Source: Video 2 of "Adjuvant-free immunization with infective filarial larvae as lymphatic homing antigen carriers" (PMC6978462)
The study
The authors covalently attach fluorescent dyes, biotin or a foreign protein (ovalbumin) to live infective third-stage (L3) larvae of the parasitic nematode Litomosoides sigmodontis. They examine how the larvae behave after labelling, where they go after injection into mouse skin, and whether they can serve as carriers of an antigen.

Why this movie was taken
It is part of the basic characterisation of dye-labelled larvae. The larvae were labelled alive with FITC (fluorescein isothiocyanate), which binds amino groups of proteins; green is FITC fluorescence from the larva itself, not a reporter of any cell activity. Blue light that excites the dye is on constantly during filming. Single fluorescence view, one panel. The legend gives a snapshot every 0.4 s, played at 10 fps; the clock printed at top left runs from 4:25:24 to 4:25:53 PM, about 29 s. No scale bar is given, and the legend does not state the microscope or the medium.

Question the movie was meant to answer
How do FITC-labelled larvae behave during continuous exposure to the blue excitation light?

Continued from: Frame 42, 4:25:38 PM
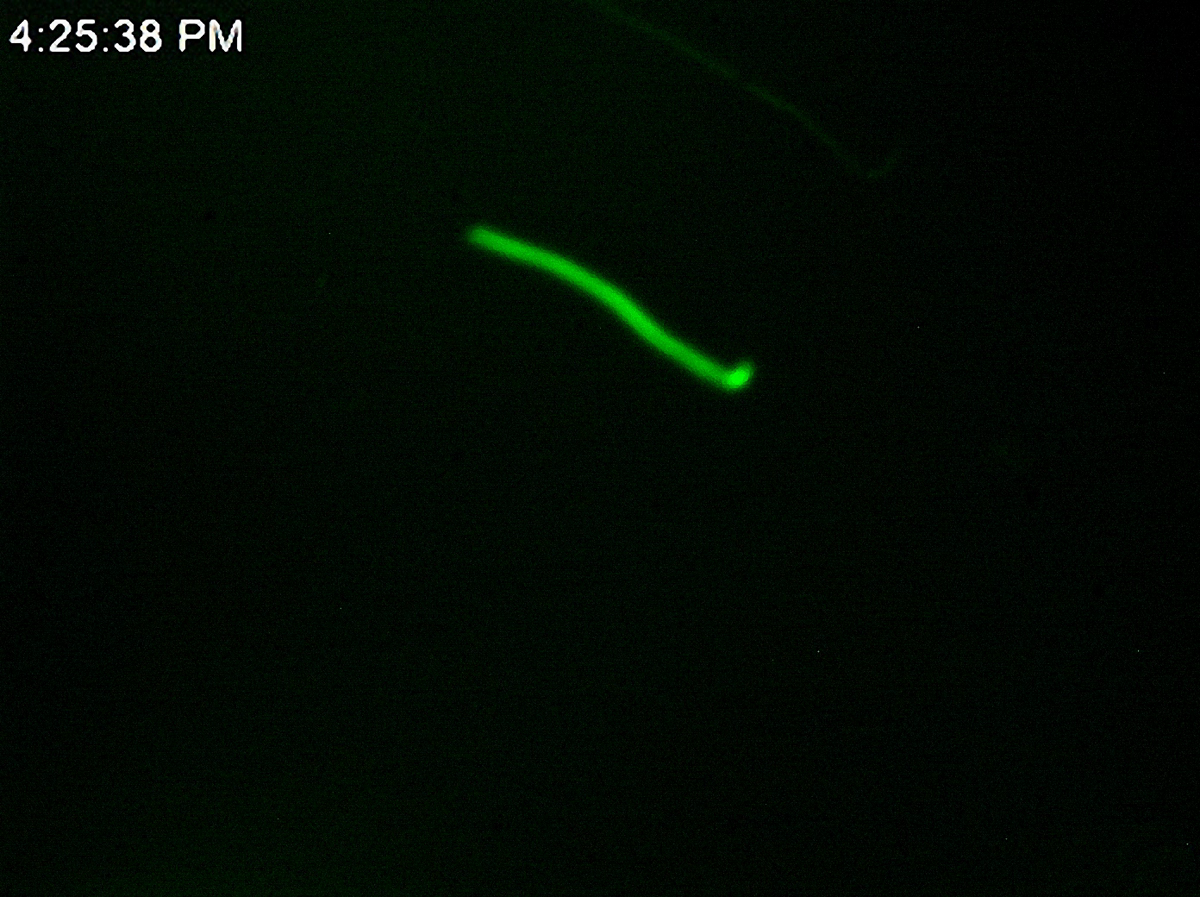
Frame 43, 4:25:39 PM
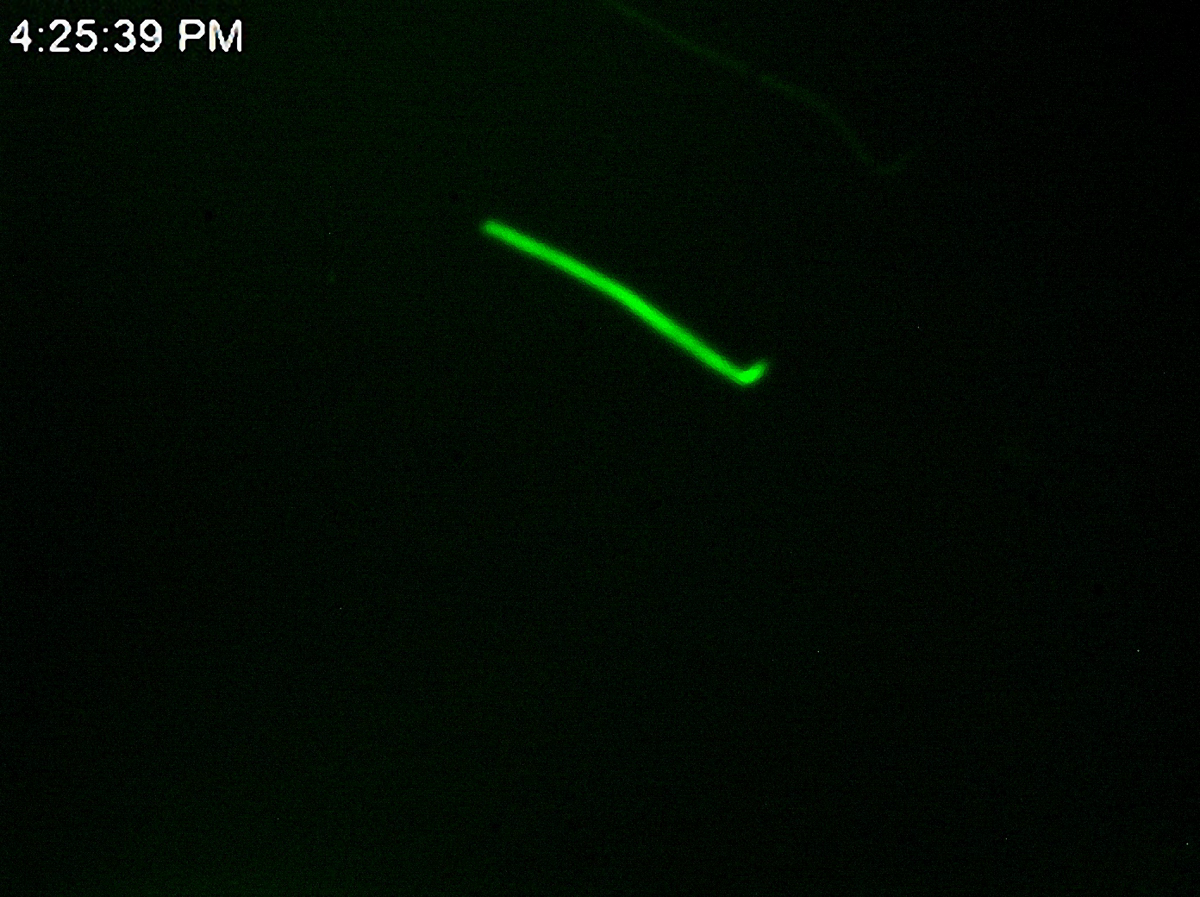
The larva appears to straighten: in this view the mid-body bend and the weaker counter-curve beside it flatten into an almost straight trunk over about a second, while the mobile end stays flexed. The muscles on opposite sides may be returning to more equal tension along much of the body. Part of the straightening is probably a change of viewing angle, however. The faint reflection, which seems to show the same larva from a different angle, still has a clear shoulder just inside the hook, so that region is probably bent toward or away from the viewer rather than relaxed. The short hook keeps its side and uncovers slightly more of its tip, probably by tilting back toward the focal plane.

The mid-body bend fades roughly where it was instead of moving on into the stiff half, so no wave is seen to continue, although strokes between snapshots could hide its path. The stiff half loses its slight arc too, so its shape is not fixed. About 15 s into this stretch, this could be a pause, a light response or early weakening; the persistent hook, and the shoulder seen only in the reflection, argue against general limpness.

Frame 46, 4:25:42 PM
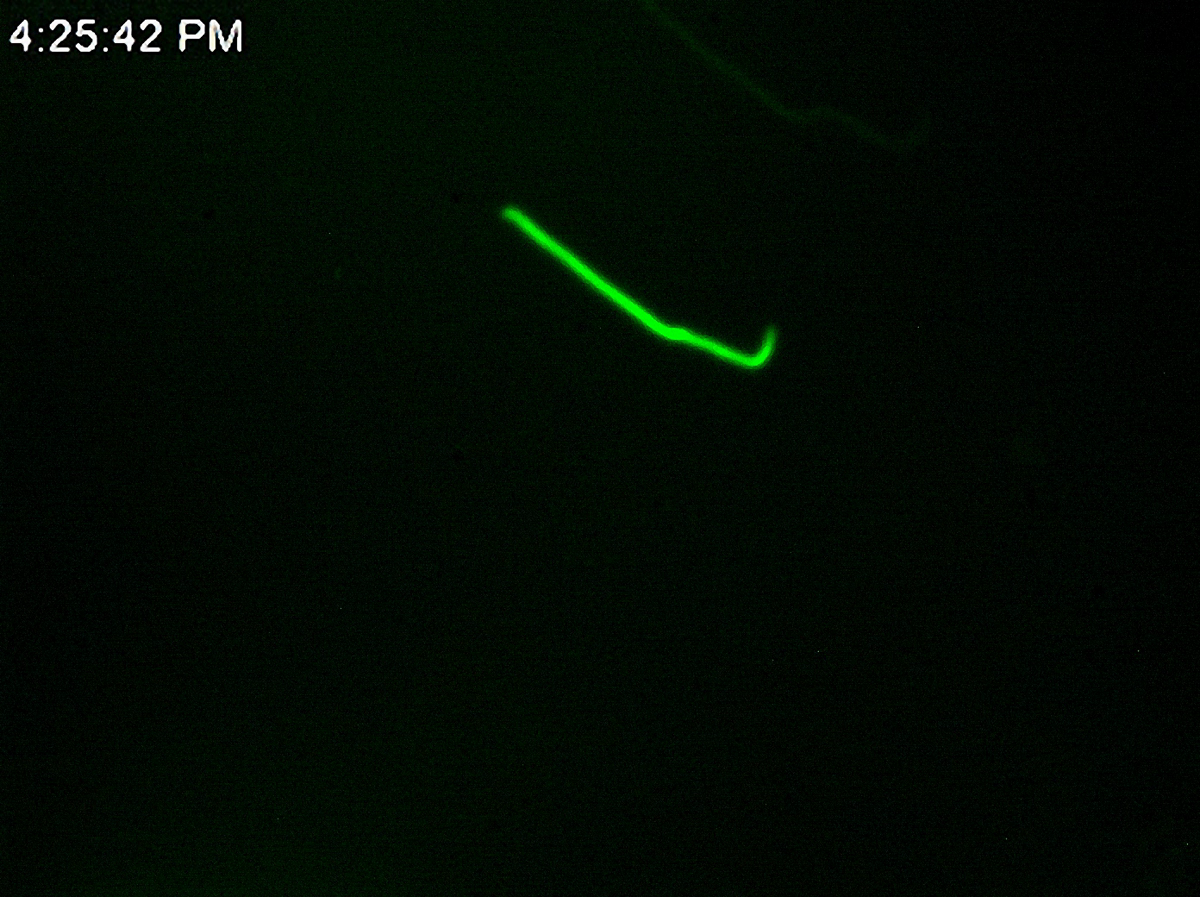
The larva is bending again after its brief straightening, so the muscles on the two sides are once more under unequal tension in neighbouring regions. Over about 3 s the hook lengthens and turns more upright without changing side. Its inner-side muscle has probably shortened further, although the tip tilting back into view may add length. A second bend to the hook's side forms just on the hook's side of mid-body, separated from the hook by a weak opposite shoulder. It deepens in place over the last second, so these frames do not show a wave travelling along the body.

The stiff half briefly curves near its free end, then straightens and tilts as the new bend deepens, consistent with recoil plus some activity of its own. About 18 s into this stretch, the earlier straightening looks more like a pause than paralysis, but movement is still smaller than at the start.

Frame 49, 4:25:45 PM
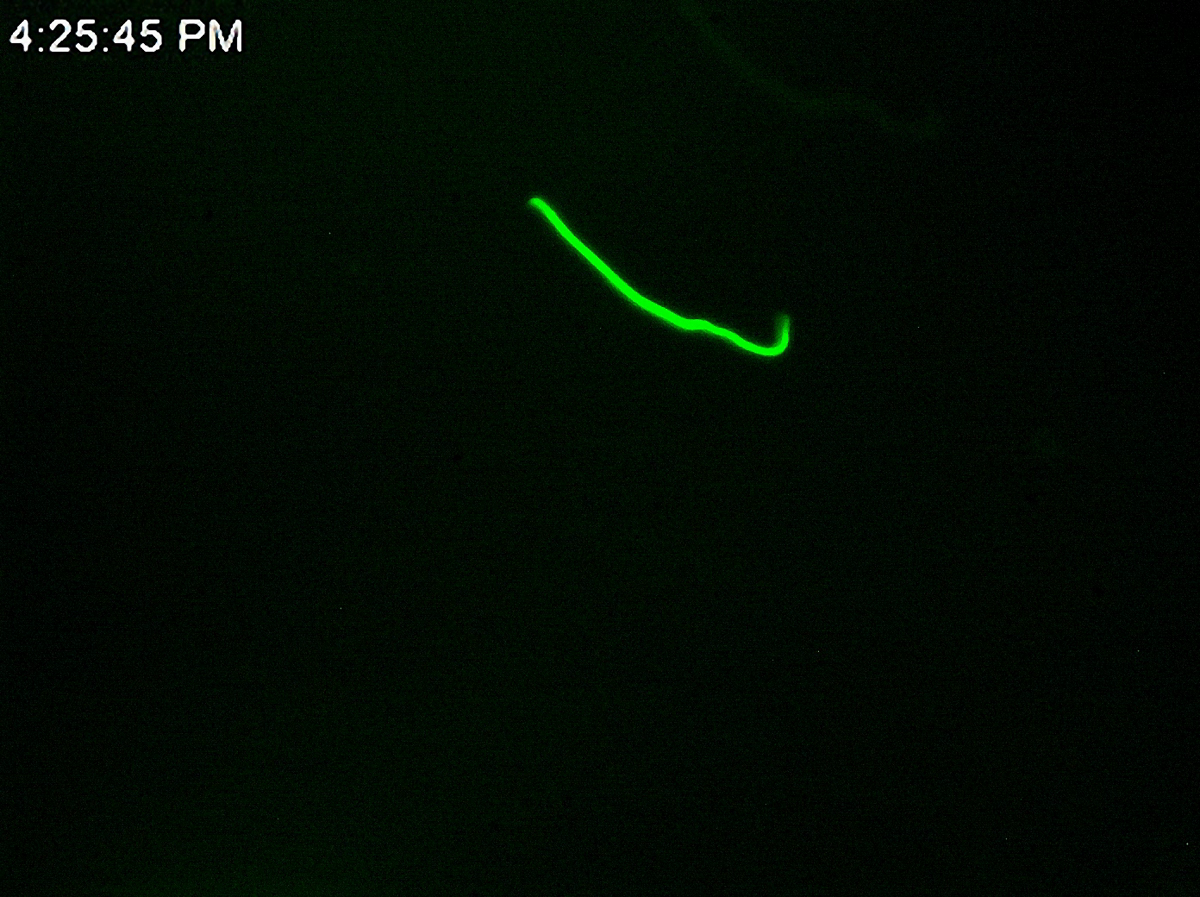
The larva is now bending its stiff half too, so body-wall muscle there can still shorten, and this half is more than a passive counterweight. Over about 3 s it goes from nearly straight to a smooth arc toward the hook's side. The kink just on the hook's side of mid-body stays where it was at nearly full depth, and in the last second a second, weaker bend to the same side appears farther from the hook. Bending therefore spreads inward rather than moving cleanly. This fits slow, sequential recruitment of muscle starting from the hooked end and gives modest support to a wave, though strokes could be missed between snapshots.

The hook tightens slightly, then eases without changing side, probably under sustained inner-side muscle tension. Between it and the arc, the opposite shoulder becomes more distinct, so both sides of the body are probably still being controlled separately.

About 21 s into this stretch, the larva moves slowly but with coordination. It is not paralysed at this point, while a light-induced slowing remains possible without a dark control.

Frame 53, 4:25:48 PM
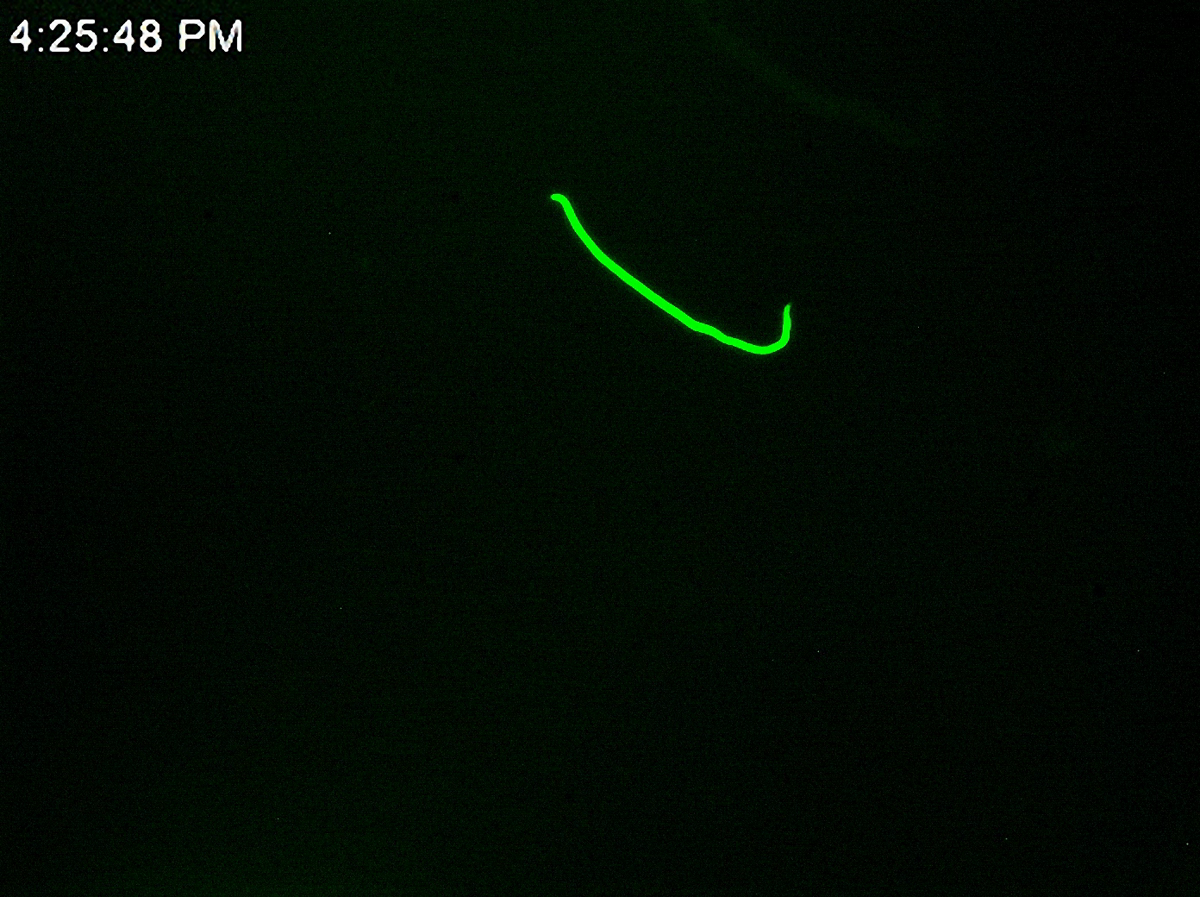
The larva now moves the free end of its formerly stiff half quickly, so nerve and muscle there can still drive a fast local movement about 24 s into this stretch. The arc in that half first flattens over about a second, probably as tension on the two sides evens out. Its tip then smears within one exposure while the adjoining body stays sharp, which points to a rapid flick, although tilting out of focus may add to it. A second later the region behind the tip bends toward the hook's side and the tip curls the opposite way.

The new bend could be the earlier arc reaching this end, but the nearly straight stage between them fits a fresh bend started at the free end at least as well. The hook persists and broadens slightly, probably under maintained muscle tension.

Correction: calling the hooked end the mobile one no longer holds, which further weakens the guess that it is the head. This flick also argues against uniform slowing under blue light.

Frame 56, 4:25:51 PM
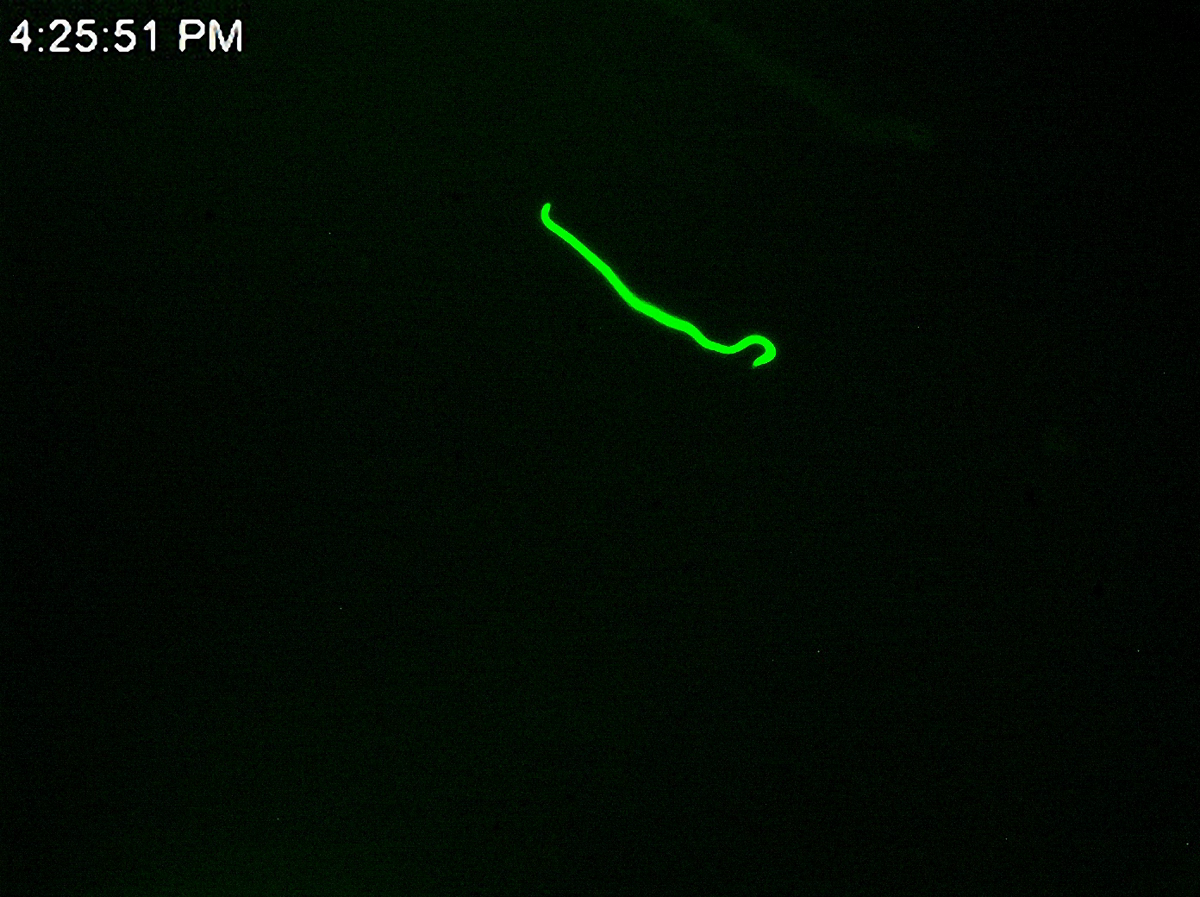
The larva switches which side of its body is shortened at both ends, so its motor circuits can still reverse muscle tension about 27 s into this stretch. The free end smears first and, within a second, has flipped its curl from away from the hook's side to toward it. The hooked end then smears into a fan and within another second curls the opposite way, its first clear reversal in the sampled frames since it became a sustained hook. Muscle on the hook's old outer side has probably shortened while the old inner side relaxed.

As the new hook forms, the old hook bend is displaced inward by about a tenth of the body length, with the next opposite bend beyond it, leaving alternating curves along that half. This is the clearest sign in these frames of a wave starting at the hooked end, though strokes could be missed and the head remains unidentified.

The larva was therefore not dead or fully paralysed during its quiet period, and the reversal argues against a fixed cuticle set. The revival is limited to the ends and the hooked half: the large mid-body bends have not returned, so progressive weakening of the trunk remains possible.

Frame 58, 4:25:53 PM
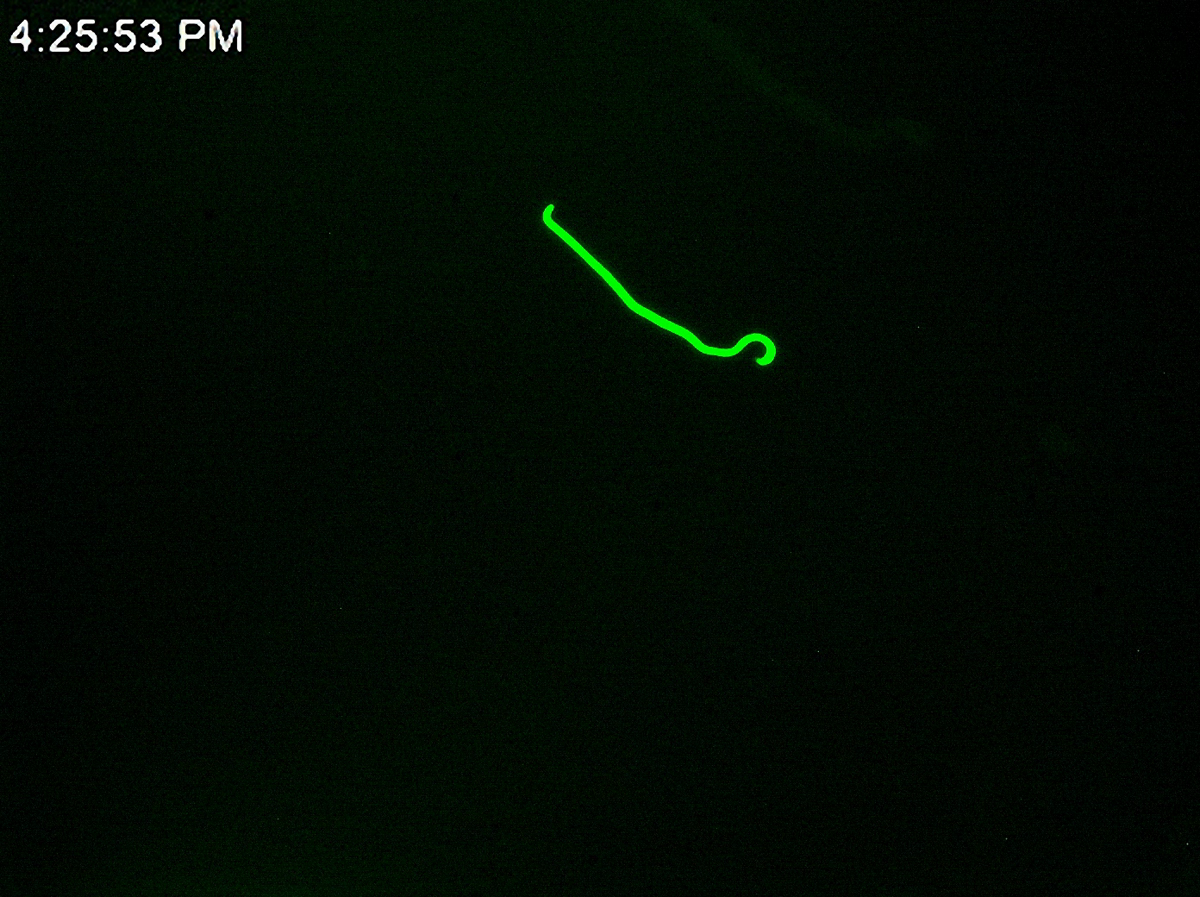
The larva almost stops, holding the posture it has just adopted. Over about 2 s its body shifts by less than 1% of its length per snapshot, after moving several times as much during the reversal. The newly reversed hook still tightens slightly, from an open crook into a rounded C, so muscle on its inner side is probably still shortening, or staying contracted, rather than going slack. The opposite bend just inward broadens almost in place, the stretch toward the free end straightens a little, and the free end keeps its small curl. No bend travels along the body, so the inward wave suggested by the reversal does not visibly continue.

This stillness could be another brief pause, or the start of immobility with both ends contracted. In *C. elegans* dying animals, body-wall muscle contracts and the body shortens [PMC5863043]; this larva shows no clear shortening, and 2 s is too brief to decide.

The labelled larva could still reverse its ends two seconds earlier, but whole-body bending has declined under blue light. Its persistent brightness shows no obvious dye loss, though saturation could hide bleaching. Without unlabelled or low-light controls, the movie alone cannot show that light caused the decline.

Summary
The *Litomosoides sigmodontis* L3 moves by shortening longitudinal body-wall muscle on one side while the other side relaxes. Its pressurised body cavity and elastic cuticle turn this into bends. FITC, probably bound to cuticle and to internal structures too, outlines these postures but does not report nerve or muscle activity.

The file opens with an earlier stretch (4:24:54–4:25:15) in which a larva, probably the same one, coiled and swung almost continuously, then quietened in its last 2–3 s. After a 9 s gap, from 4:25:24 to :27, the larva made deep mid-body bends, with one end sweeping fast enough to blur. By :28 its trunk had opened, while that end stayed hooked to one side. From about :31 it made mostly small adjustments: an S at :37, a shift of bending from near the hook to mid-body at :38, and an apparent straightening at :39 that was probably partly a change of viewing angle. A new bend formed in place at :42, and the stiffer half arced by :45. That half's free end flicked at about :48, and both ends reversed their curl by :51, displacing the old hook bend inward. By :53 the larva held almost still with its hooked end in a C. It made little headway, probably because it had little to push against. Most bends formed and faded in place; its head was not identified.

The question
The labelled larva lost most of its whole-body movement under blue light but had not clearly died by the last frame. Successive postures overlapped by about half during the early coiling and by 30–48% during the first strokes after the gap, but typically by nearly 80% from :29 to :49. Fast end movements and a reversal (:47–:51) show that it was still alive about 27 s into this stretch and nearly a minute after the file's first frame; the stillness at the end lasts only about 2 s.

The authors' legend calls this phototoxicity and reports that labelled larvae died after 15 s of imaging. The decline fits progressive light damage, perhaps through reactive oxygen species from excited FITC, but this animal's clock shows movement beyond 15 s, and an avoidance response or ordinary pausing could contribute. The label stayed bright: total fluorescence fell only about 5% from :27 to :39, and later saturation could hide bleaching. The movie follows one larva, with no dark, low-light or unlabelled control, so it cannot show the cause itself.

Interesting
1. The larva went from coiling and deep mid-body bends to a quiet trunk with active ends. After the gap it quietened within about 5 s, sooner than the roughly 18 s of the first stretch. This could mean that damage accumulated and that trunk muscle or motor circuits failed before the ends. Confidence is good for the decline, moderate that it is the same larva, and low for the cause. Test: track curvature at high frame rate in labelled and unlabelled larvae under blue, red and no light, with and without antioxidants, and with dark rests.

2. One end kept its hook to the same side for about 20 s before reversing. This could reflect sustained tone on the dorsal or ventral side, or searching by a head. Confidence is moderate for persistence, since strokes between snapshots may be missed, and low for function. Test: identify head and body side in transmitted light while filming.

3. The last strong movements were a flick of the free end and curls at both ends, followed by near stillness. This could be local motor control, or the last contractions of a failing animal. Confidence is moderate for the events and low for the meaning. Test: film for several minutes more, then touch each end to see whether the larva still responds.

